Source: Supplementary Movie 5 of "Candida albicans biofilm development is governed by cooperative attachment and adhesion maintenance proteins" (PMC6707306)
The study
The authors film the fungus C. albicans in a flow chamber with a shear force like that of saliva (0.8 dynes/cm2), and compare wild-type cells with deletion mutants for attachment, detachment and growth on the chamber surface.

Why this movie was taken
It shows the Δhog1 deletion mutant, one of the strains used to examine whether cell form is related to biofilm growth. Images are transmitted-light dark field with no fluorescent marker: cells scatter light and look bright on a dark background, and summed brightness is used as a measure of biomass; colour tints are not labels. One panel, one fixed location. Flow is from right to left. Cell-seeded medium (1×10^6 cells/ml) recirculates for the first 2 h, then cell-free medium is used. The slide is at 23 °C, the seeding flask at 37 °C. Images every 2 min up to 2 h, then every 15 min; the clock at upper left is in hours, from 0.20 h. Red scale bar 50 µm.

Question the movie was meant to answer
How do Δhog1 cells attach, change in form, detach and accumulate on the surface over time under flow?

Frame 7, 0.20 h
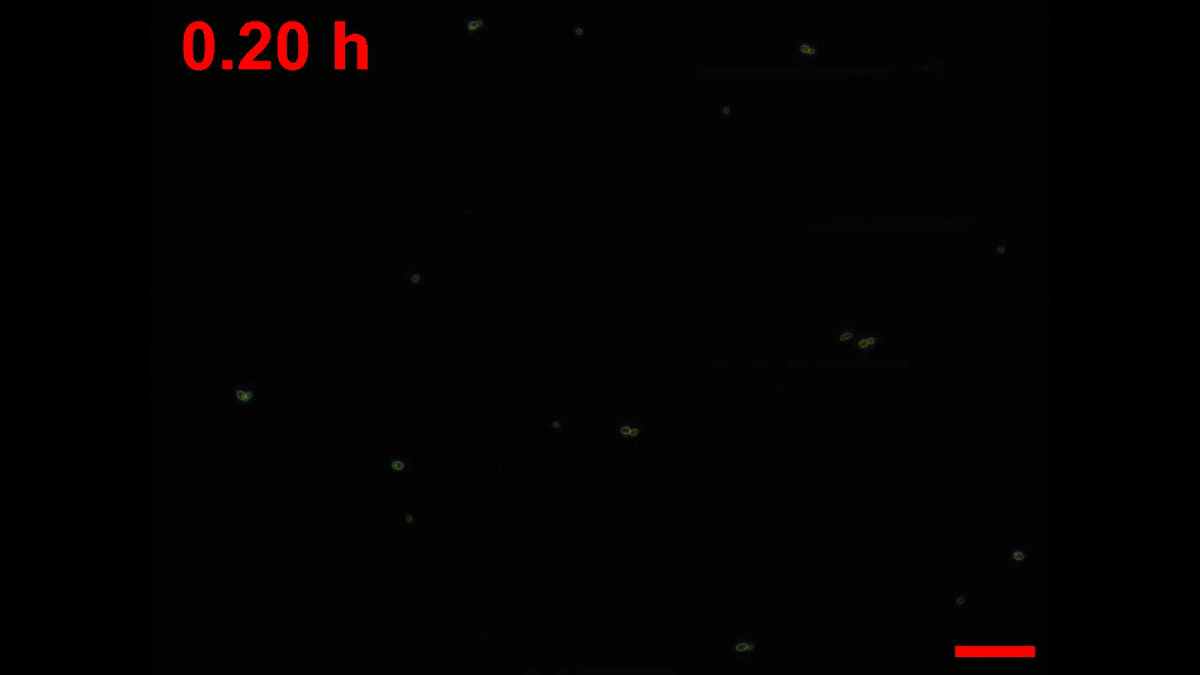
The system is a young *Candida albicans* population settling on a surface under saliva-like shear. Cells arriving from the recirculating suspension must hold on through cell-wall adhesins while drag pulls them downstream. Biomass then depends on attachment, growth and detachment together. *C. albicans* can bud as yeast or extend as hyphae, and in other work hyphae carry strong adhesins such as Als3 and Hwp1 and help hold biofilms together. These cells lack Hog1, the MAP kinase of osmotic and oxidative stress responses. Other studies report that Hog1 also restrains filamentation, so its loss can favour filaments even under weak induction. The experiment tests how the mutant's form relates to its hold on the surface. Temperature matters too: the 37 °C flask favours hyphae, whereas the 23 °C slide normally favours yeast growth.

At 0.20 h the population is in early seeding. About 16 bodies are scattered over otherwise bare surface, most only 5–10 µm across. They are round to oval single cells or close pairs, probably mothers with buds, and none carries an obvious filament. Faint streaks parallel to the flow are probably suspended cells swept past during the exposure. One frame cannot show which cells are firmly attached.

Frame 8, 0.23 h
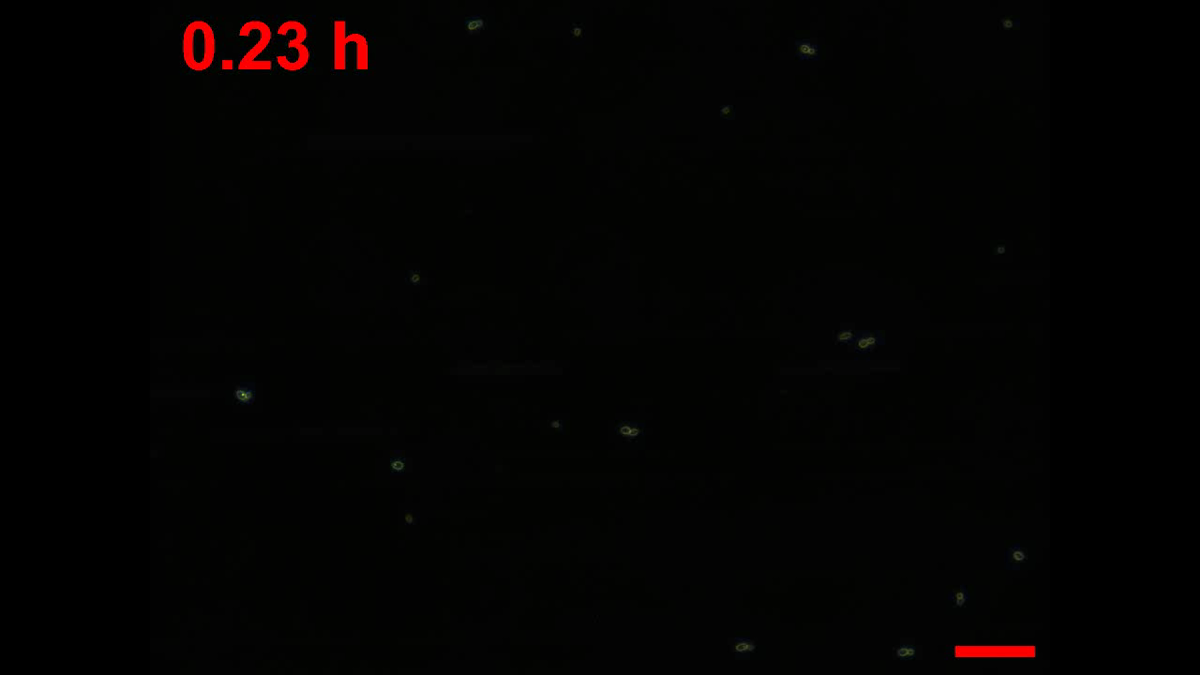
Attachment outpaces detachment over these two minutes: two bodies have newly settled, one near the upstream top corner and one at the bottom edge near the scale bar, and none of the original 16 has left. That all 16 stayed in essentially the same places under continuous drag shows they are held to the surface, probably by cell-wall adhesins already present when they landed. Fresh streaks along the flow fit suspended cells still passing by, so only some of those carried past are captured.

One small cell near the lower upstream edge now looks larger, brighter and elongated across the flow. Two minutes is far too short for a bud to grow that much, since budding takes an hour or more. More likely the cell tipped over on its attachment point, was replaced, or was joined by another cell. All bodies remain yeast-like, without filaments, so the gain in biomass so far comes from recruitment rather than growth.

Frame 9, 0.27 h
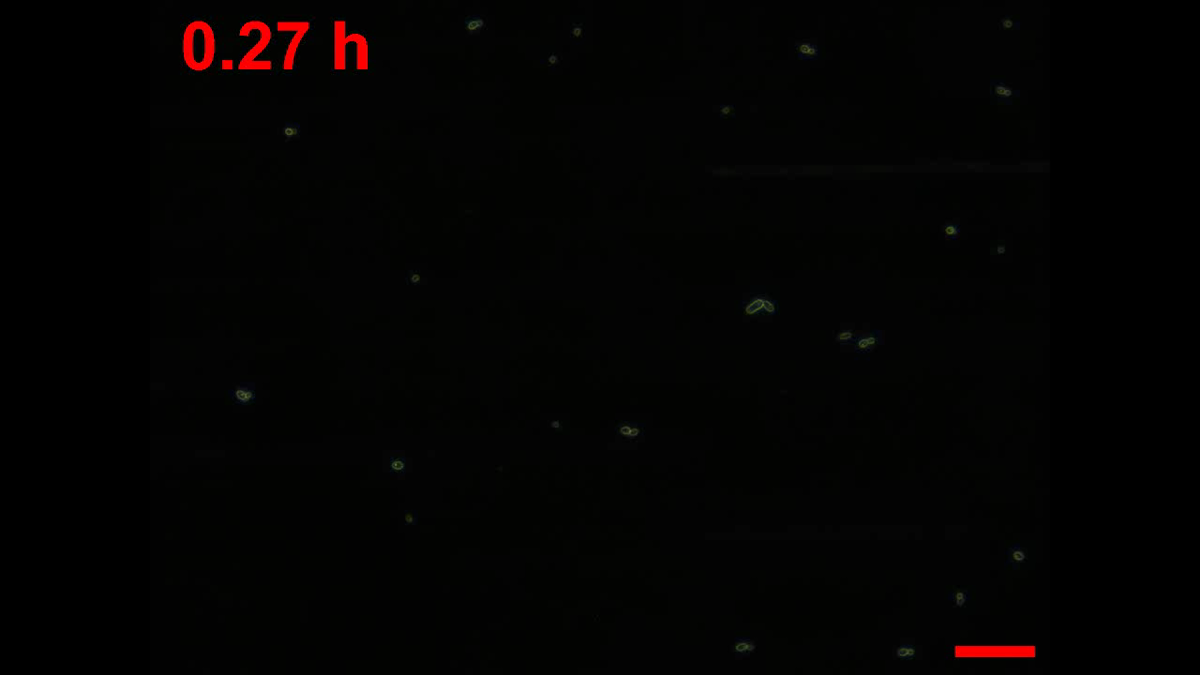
Recruitment continues with no detachment: five new bodies have settled on bare surface, bringing the total to about 23, and all 18 present two minutes earlier hold their positions. The rise from two to five arrivals is too small a sample to show that capture is speeding up. The newcomers land apart from residents, so they are probably binding the surface itself rather than other cells.

One arrival, in the middle of the field, differs from the rest. It is an elongated cell about 12 µm long joined at an angle to a shorter one, with a constriction between them, which suggests a mother and a large daughter that stay attached. The site was empty two minutes ago, so this form developed before landing, probably in the warm flask. It resembles an elongated yeast or short pseudohypha more than a true hypha, and one example cannot be credited to loss of Hog1. Its larger area may give it more contact but also more drag. The other arrivals are yeast-like singles or pairs.

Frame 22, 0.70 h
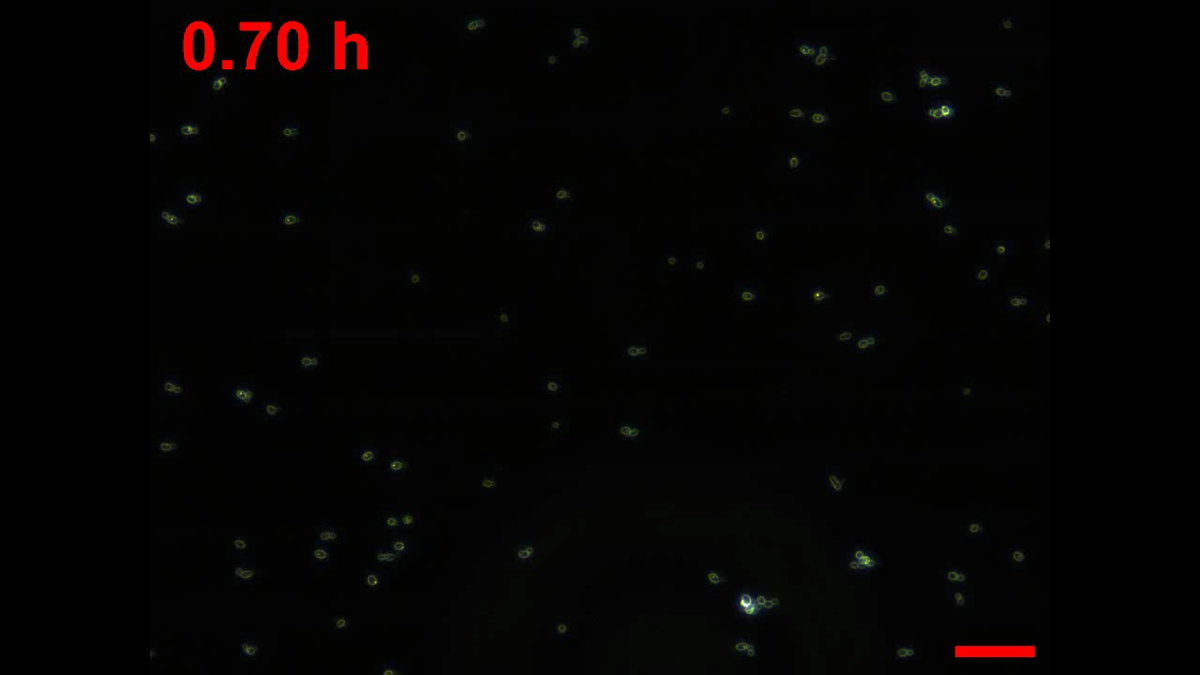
Recruitment dominates, and the mutant cells now also capture one another. The attached population rises from about 23 bodies to nearly 80 in 26 minutes, while all the other residents from 0.27 h keep their places. The exception is the elongated pair, which is gone by 0.33 h, so its larger contact area did not secure it. Drag on a weakly held, longer body is a likely cause, but a single loss cannot link form to detachment.

Small clusters form near the bottom of the field and near the upstream top corner. The brightest starts as a budded group and gains cells in abrupt steps within minutes; a neighbouring pair becomes a clump the same way. That is too fast for division, so passing cells or small flocs are probably sticking to residents through cell–cell adhesins, or being caught in the slowed flow beside them. Settled cells remain yeast-like. One newly landed elongated cell, about 12 µm long, arrived already in that form.

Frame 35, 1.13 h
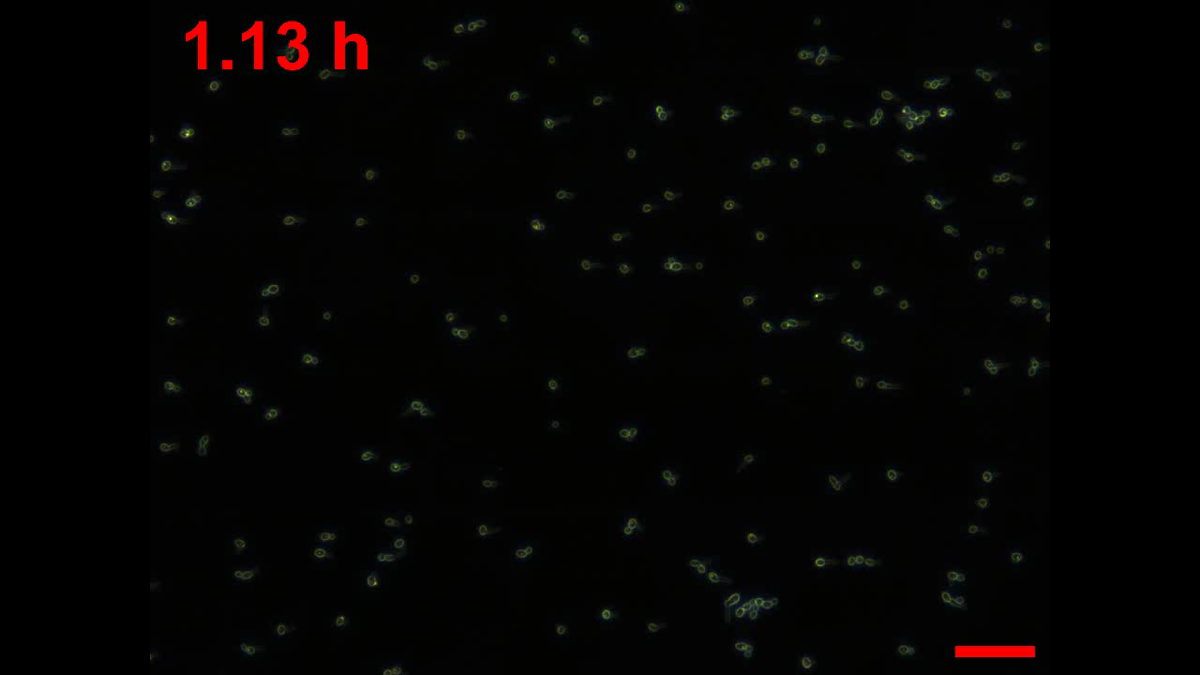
The mutant population still gains mainly by recruitment, rising from about 80 bodies to about 140 while nearly all residents hold. The clumps behave differently. The one near the upstream top corner gains cells by 0.77 h, then the bright clumps spread almost together, mostly within the two minutes from 1.03 to 1.07 h. Cells from the top clump now lie side by side, extending downstream, and the others have flattened into rows or loose patches. A brief change in flow is a likely cause, though no direct evidence of it is visible. If so, stacked cells held one another less firmly than cells bound to the surface. Brightness falls when stacks spread, so the dimming need not mean lost biomass.

Filamentation is also beginning. Faint projections, mostly on the upstream side, lengthen on residents whose bodies do not move: the elongated cell that landed near 0.63 h carries only a stub at 0.70 h, and its oblique projection gains about 4 µm by 1.13 h, making a V. Steady growth at an angle to the flow fits a germ tube better than an optical streak. One newcomer already carried its projection when first seen near 0.93 h, so some cells probably began germinating in the warm flask.

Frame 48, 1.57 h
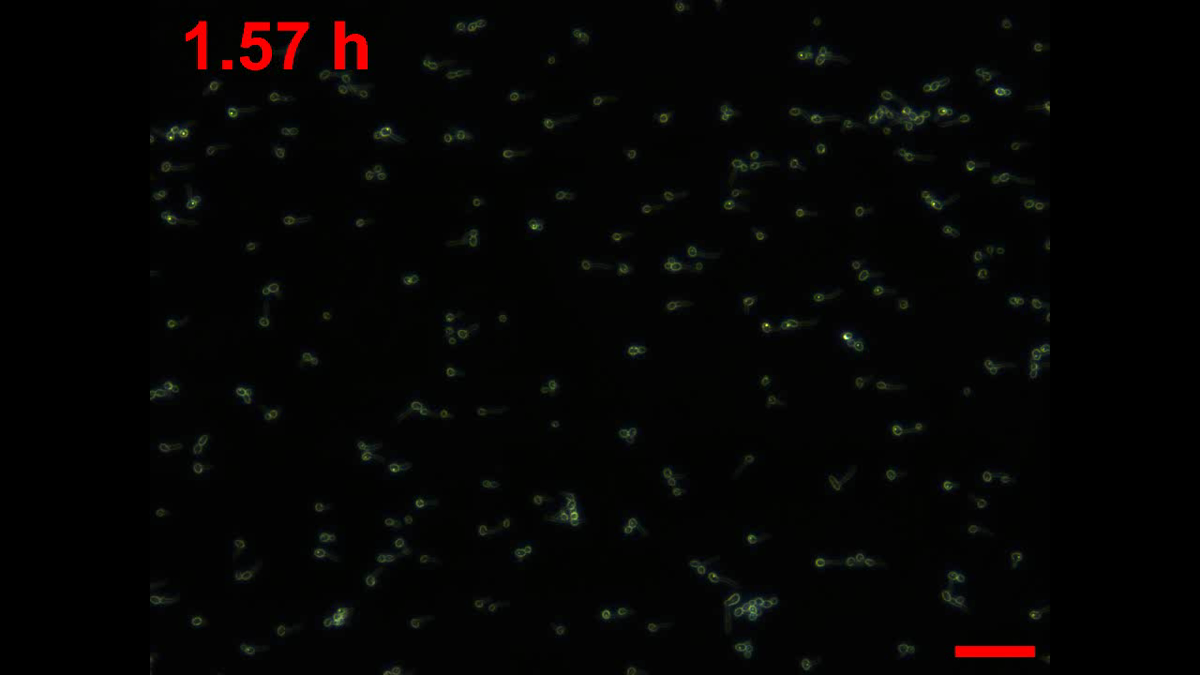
The mutant is now filamenting widely while recruitment continues. Projections on residents have lengthened by several micrometres while the cell bodies stayed put: the V-shaped cell's tube gains about 5 µm more, and another projection points across the flow. Growth in directions unrelated to flow supports probable germ tubes. Some newcomers land already bearing tubes, so priming in the 37 °C flask may contribute, but wild-type cells seeded the same way in the companion movie are still budding yeast at this time. Relaxed filamentation control without Hog1 is therefore the likelier main cause. Many tubes point upstream. If the tubes are the stickier part, drag could leave bodies trailing behind them at landing, though this is only a guess.

Attached bodies rise from about 140 to roughly 180–190, with no clear loss of residents. One single cell becomes a trio within about 10 minutes, and a bright clump builds on formerly bare lower surface, both too fast for division. Cell–cell capture therefore continues alongside tube growth, which now also adds biomass.

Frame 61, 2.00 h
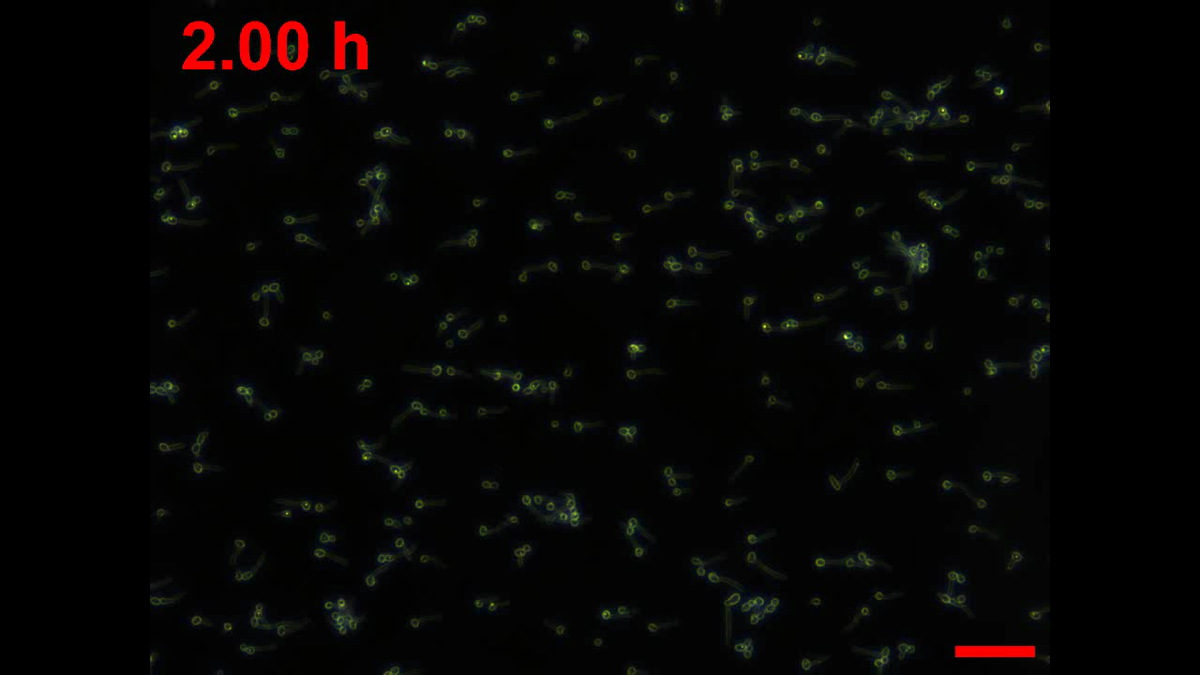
The mutant now accumulates by two routes: residents filament in place, and pre-formed, tube-bearing flocs arrive from the flask. Tubes on anchored residents have lengthened by roughly 4–6 µm, some to over 20 µm, with parallel sides and no obvious constriction at the neck, which favours germ tubes over pseudohyphae. Some cells remain tubeless, so induction is uneven. Several tubes now reach neighbours and begin to link them, though contact does not prove adhesion.

A large floc with fanned tubes appears by 1.80 h, far too quickly to have grown there, so these cells probably filamented and aggregated in the warm suspension. Its tubes point largely downstream, so the guess that tubes anchor upstream is not general. Another group joins a resident trio by 1.87 h, and a row lands by 2.00 h. The lower bright clump spreads by 1.70 h without obvious cell loss, again suggesting weak stacking. Bodies now clearly exceed 200, with few evident departures. As seeding ends, further gain should depend increasingly on growth.

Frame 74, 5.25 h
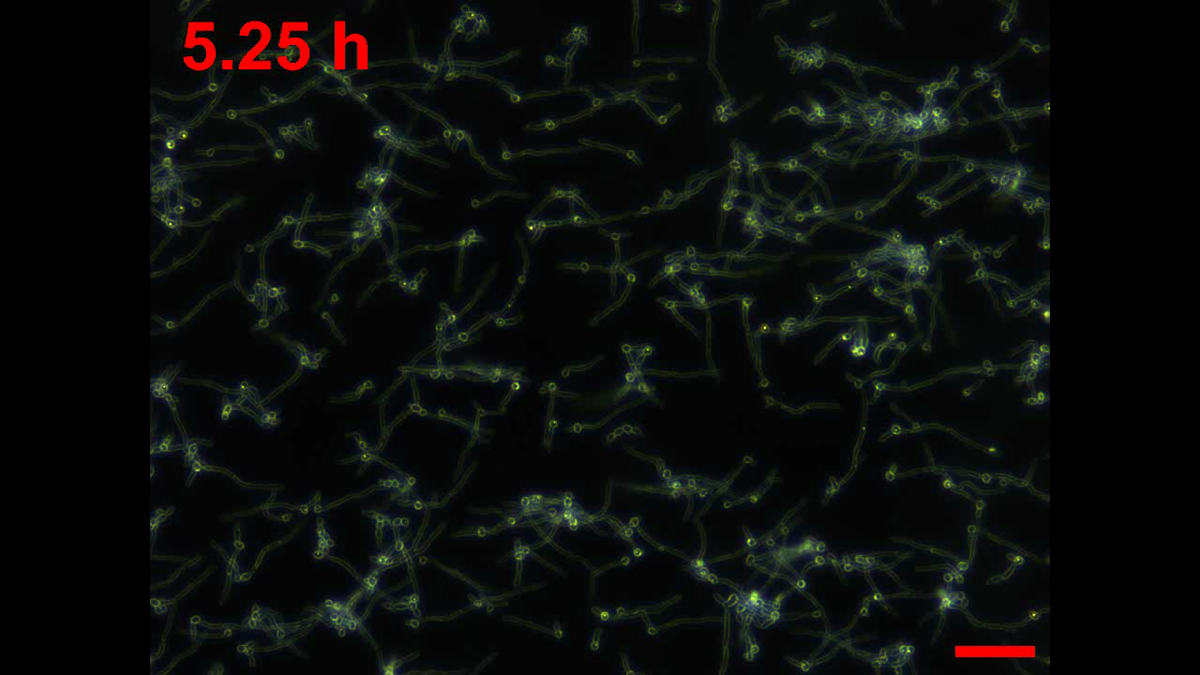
Growth has overtaken recruitment: the mutant's germ tubes have become hyphae that are knitting the settled cells into a network. One oblique tube in the lower upstream half, on the V-shaped cell, lengthens steadily from just over 20 to about 65 µm, roughly 13 µm/h, while its mother cell stays put and starts a second tube. Its mostly parallel walls fit polarised tip growth. Wild-type cells filmed in the same chamber at the same temperature remain short chains of budding yeast at this time, so medium or flask priming alone is an unlikely cause. Relaxed filamentation control without Hog1 is favoured, and an earlier flow study also saw sustained hyphal elongation of Δhog1 at room temperature (PMC5715965).

Hyphae grow with, against and across the flow, and one reaches a neighbouring cell by 4.25 h. Most residents hold, but some cells barely elongate, and a few are lost, including part of the row that landed by 2.00 h.

Recruitment has not fully stopped. A fanned group settles by 2.50 h and two more filament-bearing groups appear between 3.50 and 4.25 h, after cell-free medium began; they probably detached upstream and reattached. Parts of the clumps blur, suggesting hyphae now rise off the surface. Bare patches persist, so biomass grows mainly from established cells.

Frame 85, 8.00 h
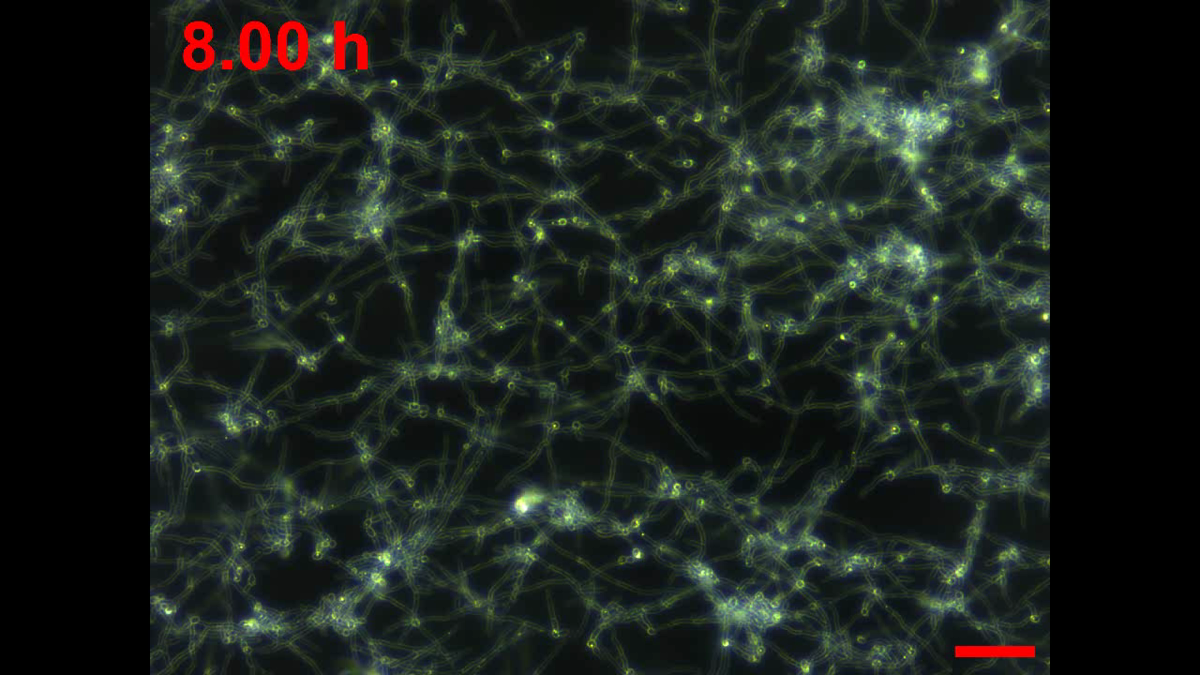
The mutant biofilm is closing into a connected mesh, as hyphae lengthen across gaps and cross neighbours while most anchored cells hold. By 8.00 h the hyphae span most of the formerly open surface. The long oblique hypha followed earlier is still in place, now crossed by others, while a tuft of new filaments grows around its mother cell. Short side projections on some hyphae suggest branching, which would add growing tips and speed biomass gain.

The clumps brighten and blur, most strongly after 7.00 h, which fits filaments rising above the surface; haze from overlapping layers makes brightness an imprecise biomass measure here.

Detachment is now clearer. A bright tufted group below the middle upstream clump is gone by 5.75 h, a row beside that clump leaves its place between 6.50 and 6.75 h, and a rounded cluster at the top edge is gone by 7.25 h. The tufted group carried filaments, so filament form alone does not guarantee retention. Local losses are outweighed by growth and by new bright masses, including one near the upstream top corner by 7.50 h, probably recaptured fragments. Extra round cells along hyphae could be recaptured yeast or lateral buds.

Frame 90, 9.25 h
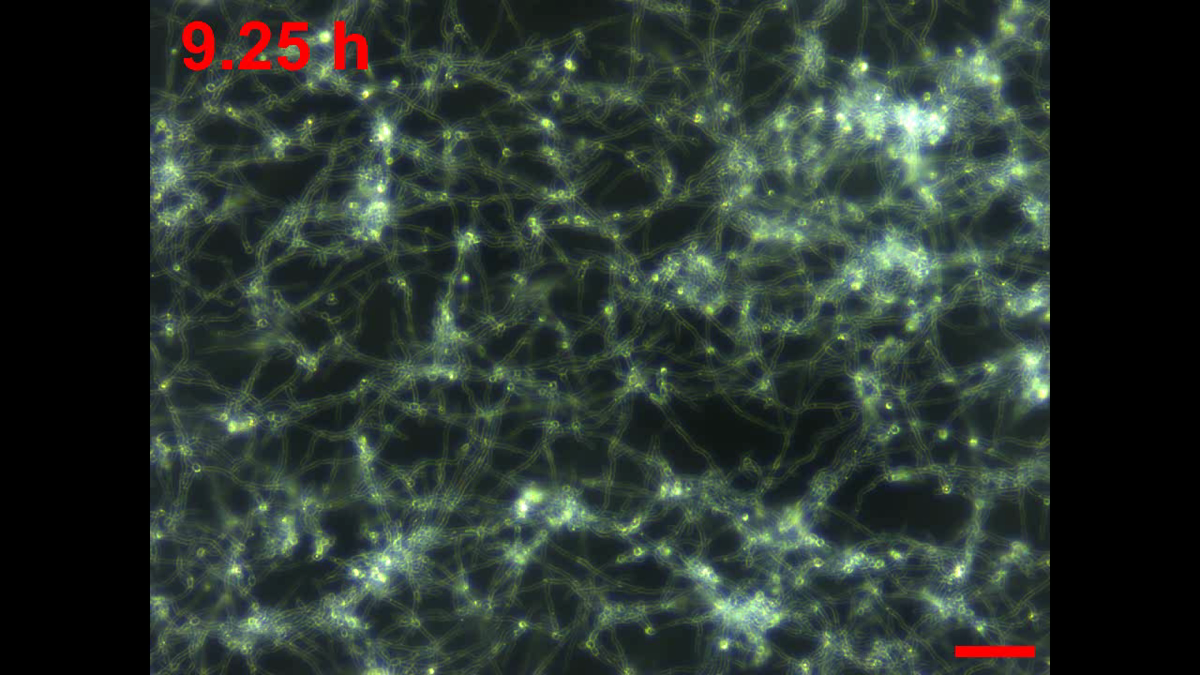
The mutant biofilm is now thickening more than it spreads. The hyphal framework stays largely in place while filaments fill the spaces between its strands, most clearly around the two upstream clumps. There the change is gradual from 8.00 to 9.25 h, which fits continued tip growth and branching better than sudden arrival of flocs. The clump edges become fuzzy and individual walls harder to trace, so hyphae are probably extending above the surface. Scattered haze from those layers also lifts the background, so summed brightness may overstate the biomass gain.

More rounded cells appear along hyphae and over the clumps, some out of focus. They could be lateral yeast buds or recaptured cells; their origin is not resolved.

No large section tears away, so crossing and entangled filaments probably share the drag, with adhesins likely helping. The two largest lower upstream gaps narrow only slightly, showing that new growth remains concentrated where cells were already established.

